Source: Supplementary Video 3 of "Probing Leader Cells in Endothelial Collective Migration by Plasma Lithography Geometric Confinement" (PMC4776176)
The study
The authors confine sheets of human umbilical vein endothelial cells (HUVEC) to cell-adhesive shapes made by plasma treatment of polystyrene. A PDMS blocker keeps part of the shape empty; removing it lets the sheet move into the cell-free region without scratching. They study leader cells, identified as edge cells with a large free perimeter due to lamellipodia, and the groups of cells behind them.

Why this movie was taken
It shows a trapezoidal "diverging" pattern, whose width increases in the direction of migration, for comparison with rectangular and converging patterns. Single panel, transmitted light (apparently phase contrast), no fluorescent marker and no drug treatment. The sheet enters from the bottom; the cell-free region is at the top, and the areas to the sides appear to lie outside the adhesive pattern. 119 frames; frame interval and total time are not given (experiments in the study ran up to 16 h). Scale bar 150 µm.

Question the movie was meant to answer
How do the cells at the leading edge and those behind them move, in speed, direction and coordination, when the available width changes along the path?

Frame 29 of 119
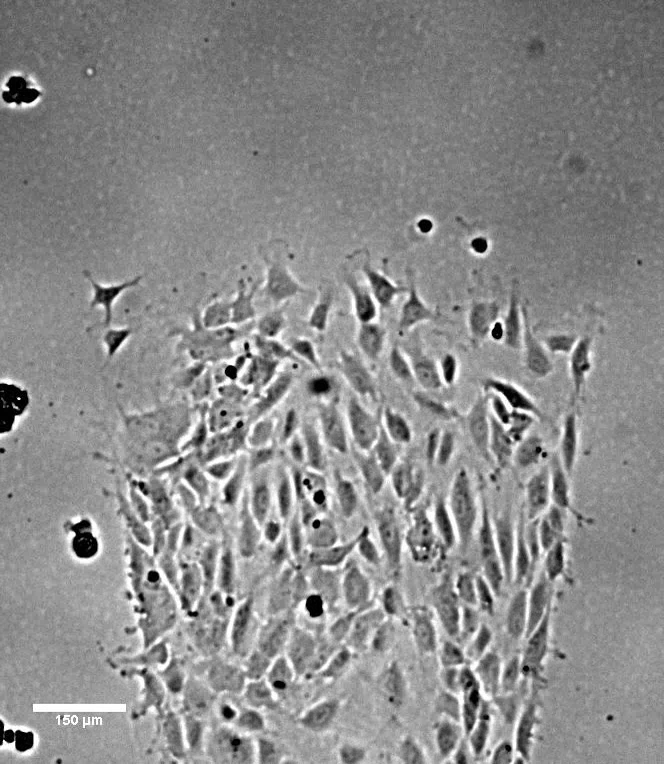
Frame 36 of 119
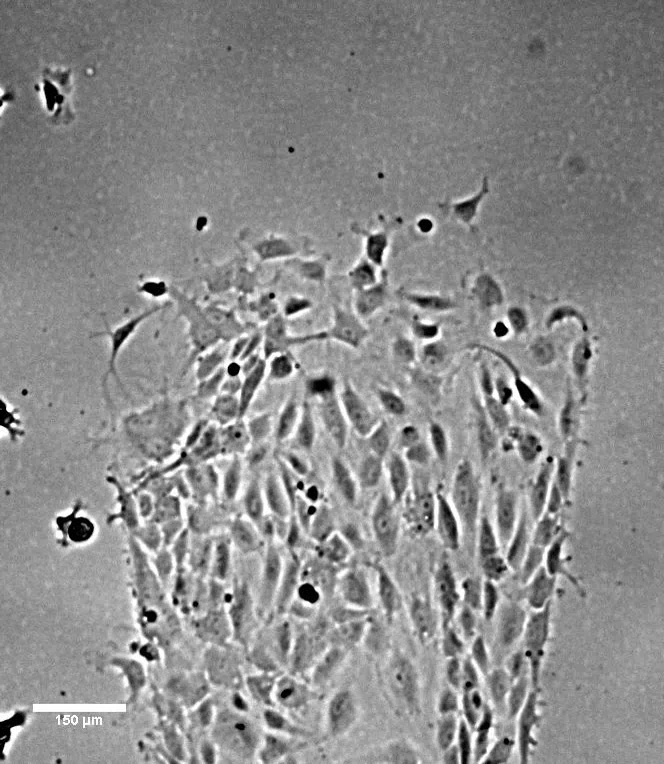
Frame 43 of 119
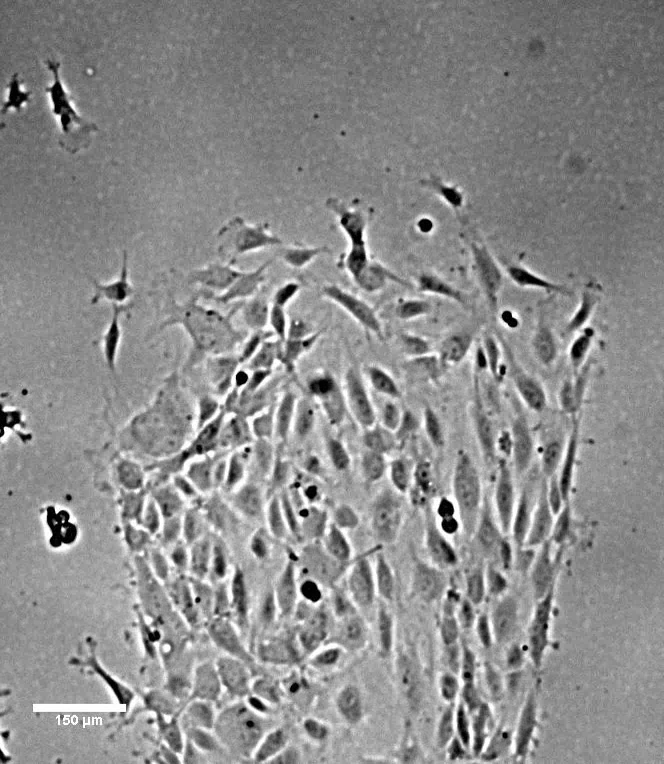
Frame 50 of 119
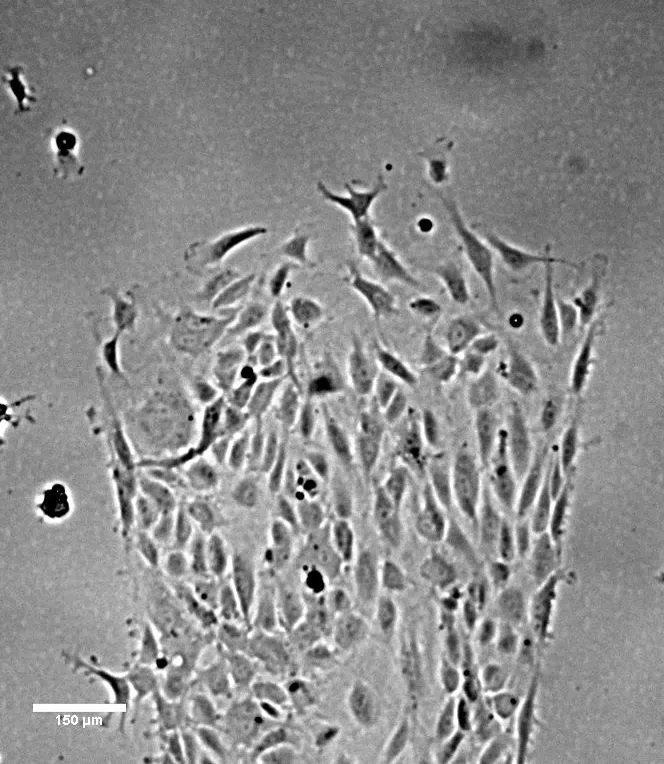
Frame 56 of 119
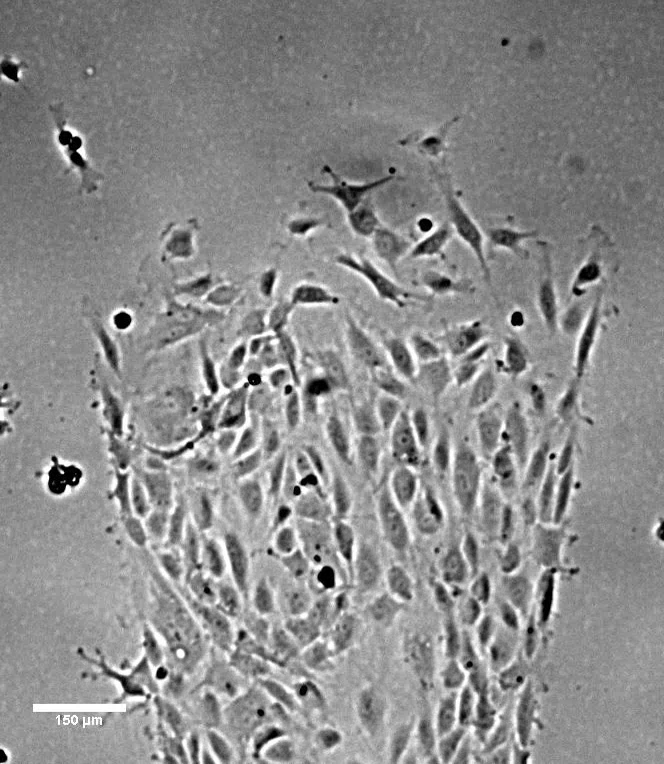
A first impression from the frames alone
The knot makes almost no net forward progress and drifts inward, against the widening, while cells move past it. Seen: a small dark body in or beside the knot keeps nearly the same position along the channel from about frame 24 to 119. It shifts roughly 100 µm toward the midline, so it is not simply stuck to the plastic. Over the same period the front moved hundreds of µm ahead, and a similar dark body near the right front was carried more than 200 µm forward and outward. The earlier notes describe the knot tightening and relaxing, but not that it is nearly pinned and moves against the divergence. Inference: a contractile hub may act as a sink or anchor that the flow goes around, which could explain why the left front lagged. Crowding around dead cells is an alternative.

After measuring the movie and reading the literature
A slow patch inside an advancing cell sheet
In one movie, one small dark body inside an advancing sheet of blood-vessel cells gained no ground while the front advanced hundreds of micrometres; it sat in a patch of unusually slow cells, but no flow of cells toward that patch was found and the cause of the slowness is unknown.

One test came out against my own first reading, so it goes first. I had called the stalled dark body passive debris carried by slow neighbours. When PIV windows containing the body are removed, its steps follow the ring at 30-60 µm only weakly (0.14 and 0.21), and that ring moves 8 µm inward against the body's 99 µm. Tests that would name a cause (force maps, myosin, ablation, replicate trapezoids) cannot be run on this material.

What is seen is one body in one movie. It was found in 118 of 119 frames, and moved 8 µm backward and 99 µm inward from frame 24 to 119, with drift of at most about 7 µm. The front advanced about 250-350 µm. The body had made no progress in frames 1-24 either. Of 12 dark bodies tracked in the sheet, 10 gained ground and 2 did not, this one and one in the slow zone behind it.

Two details of the first description need changing. The right-front body advanced about 180 µm, not more than 200. The body also leaves the knot after about frame 63, so its inward drift is mostly not the knot's. One large flat cell passed it while also moving inward.

The patch is real and unusual. Of 100 tracers started near the front, none ended behind its start; 11 gained under 75 µm, and 9 of those 11 lay at or just behind the knot. Forward flow rises with distance from the body, from 30 µm at 30-60 µm to 159 µm at 130-180 µm. The nearest neighbours are thus slow too, which the first reader named as a refuting result.

A sink is not supported. Radial flow at the knot is -0.02 µm per frame, and 13 of 48 other sites are as low or lower. Added inflow of 0.25 µm per frame was recovered as a shift of about 0.21, so a moderate lasting sink would have been seen; a weaker or brief one might not.

An anchor is neither shown nor excluded. The left front lagged at frames 44-63 but was level by 101 with the patch still slow. Local heterogeneity from crowding, adhesion or dead material is simpler, but untested.

A related slow patch appears in 1 of 3 other movies, and an equivalent knot in none. The source paper reports slow interiors and low coherence in diverging sheets, without this patch; its supplementary figures were not available. Uneven monolayers are known. I score it low.

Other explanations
Contractile hub as a sink (about 4%). For: dark, tightened cells and a transient arc at frames 44-63. Against: mean radial velocity 40-100 µm from the knot over frames 44-119 is -0.02 µm/frame; 13 of 48 other sites are at or below it (site mean 0.04, SD 0.11). The test would have seen a moderate sink: added inflow of 0.25, 0.5 and 1.0 µm/frame (peak) shifted the reading from -0.01 to -0.22, -0.44 and -0.90 (19 frame pairs, SEM 0.09). A weaker or brief sink is not excluded; six shorter windows gave -0.13 to +0.20.
Anchor that slows its surroundings (about 20%). For: 9 of the 11 slowest of 100 tracers lie at the knot, flow is faster on both sides, and left bands lagged at frames 44-63 (283/207 and 279/238, against 188/166 and 158/147). Against: left bands are level by frame 101 (95/129 against 105/113) with the patch still slow, the body was stationary before the knot tightened, and cause cannot be separated from location in one movie.
Body itself passively carried (about 10%): see the mixed correlations above.
Fixed smudge at (321,385) as an obstacle (about 5%): never moves, but is blurred without a halo and cells cross it, so more likely dirt out of focus.
Several bodies, stuck to plastic, or camera drift (under 5%): excluded for the main body by a check.

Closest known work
Nearest opened: PMC4776176 (source; opened), same kind of sheet: slow interior, poor coherence in diverging patterns. Left over: one patch near the left front that stays slow for most of the movie and is passed by neighbours, not described there.
PMC6110746 (opened, passages): migrating epithelial monolayers have dynamic heterogeneity, with jammed and less jammed regions and uneven stress over several cell diameters. Same: uneven sheet. Differs: epithelial, stress maps, focus on leader emergence, no stalled body or overtaking in the passages read.
PMC5990758 (not opened, abstract opening only): density sets velocity. PMC11378474 (not opened, abstract opening only): compression leads to jamming or extrusion. Both are leads only.
Ten searches in total could be made; eight or nine were used and none returned a direct match for a stalled contractile knot in an endothelial sheet.

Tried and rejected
A first nearest-blob tracker lost the body after about frame 57 and reported false stops; replaced by anchor-guided linking with a full montage. The first correlations of body with flow (0.59, 0.69) used windows containing the body; redone without them they fall to 0.41 and -0.07 (36 pairs) and 0.14 and 0.21 (76 pairs), so passive carriage was dropped as the main reading. Track from (310,489) jumped between objects and was not used. Video 1 appears to repeat images, so its jitter values were not used.

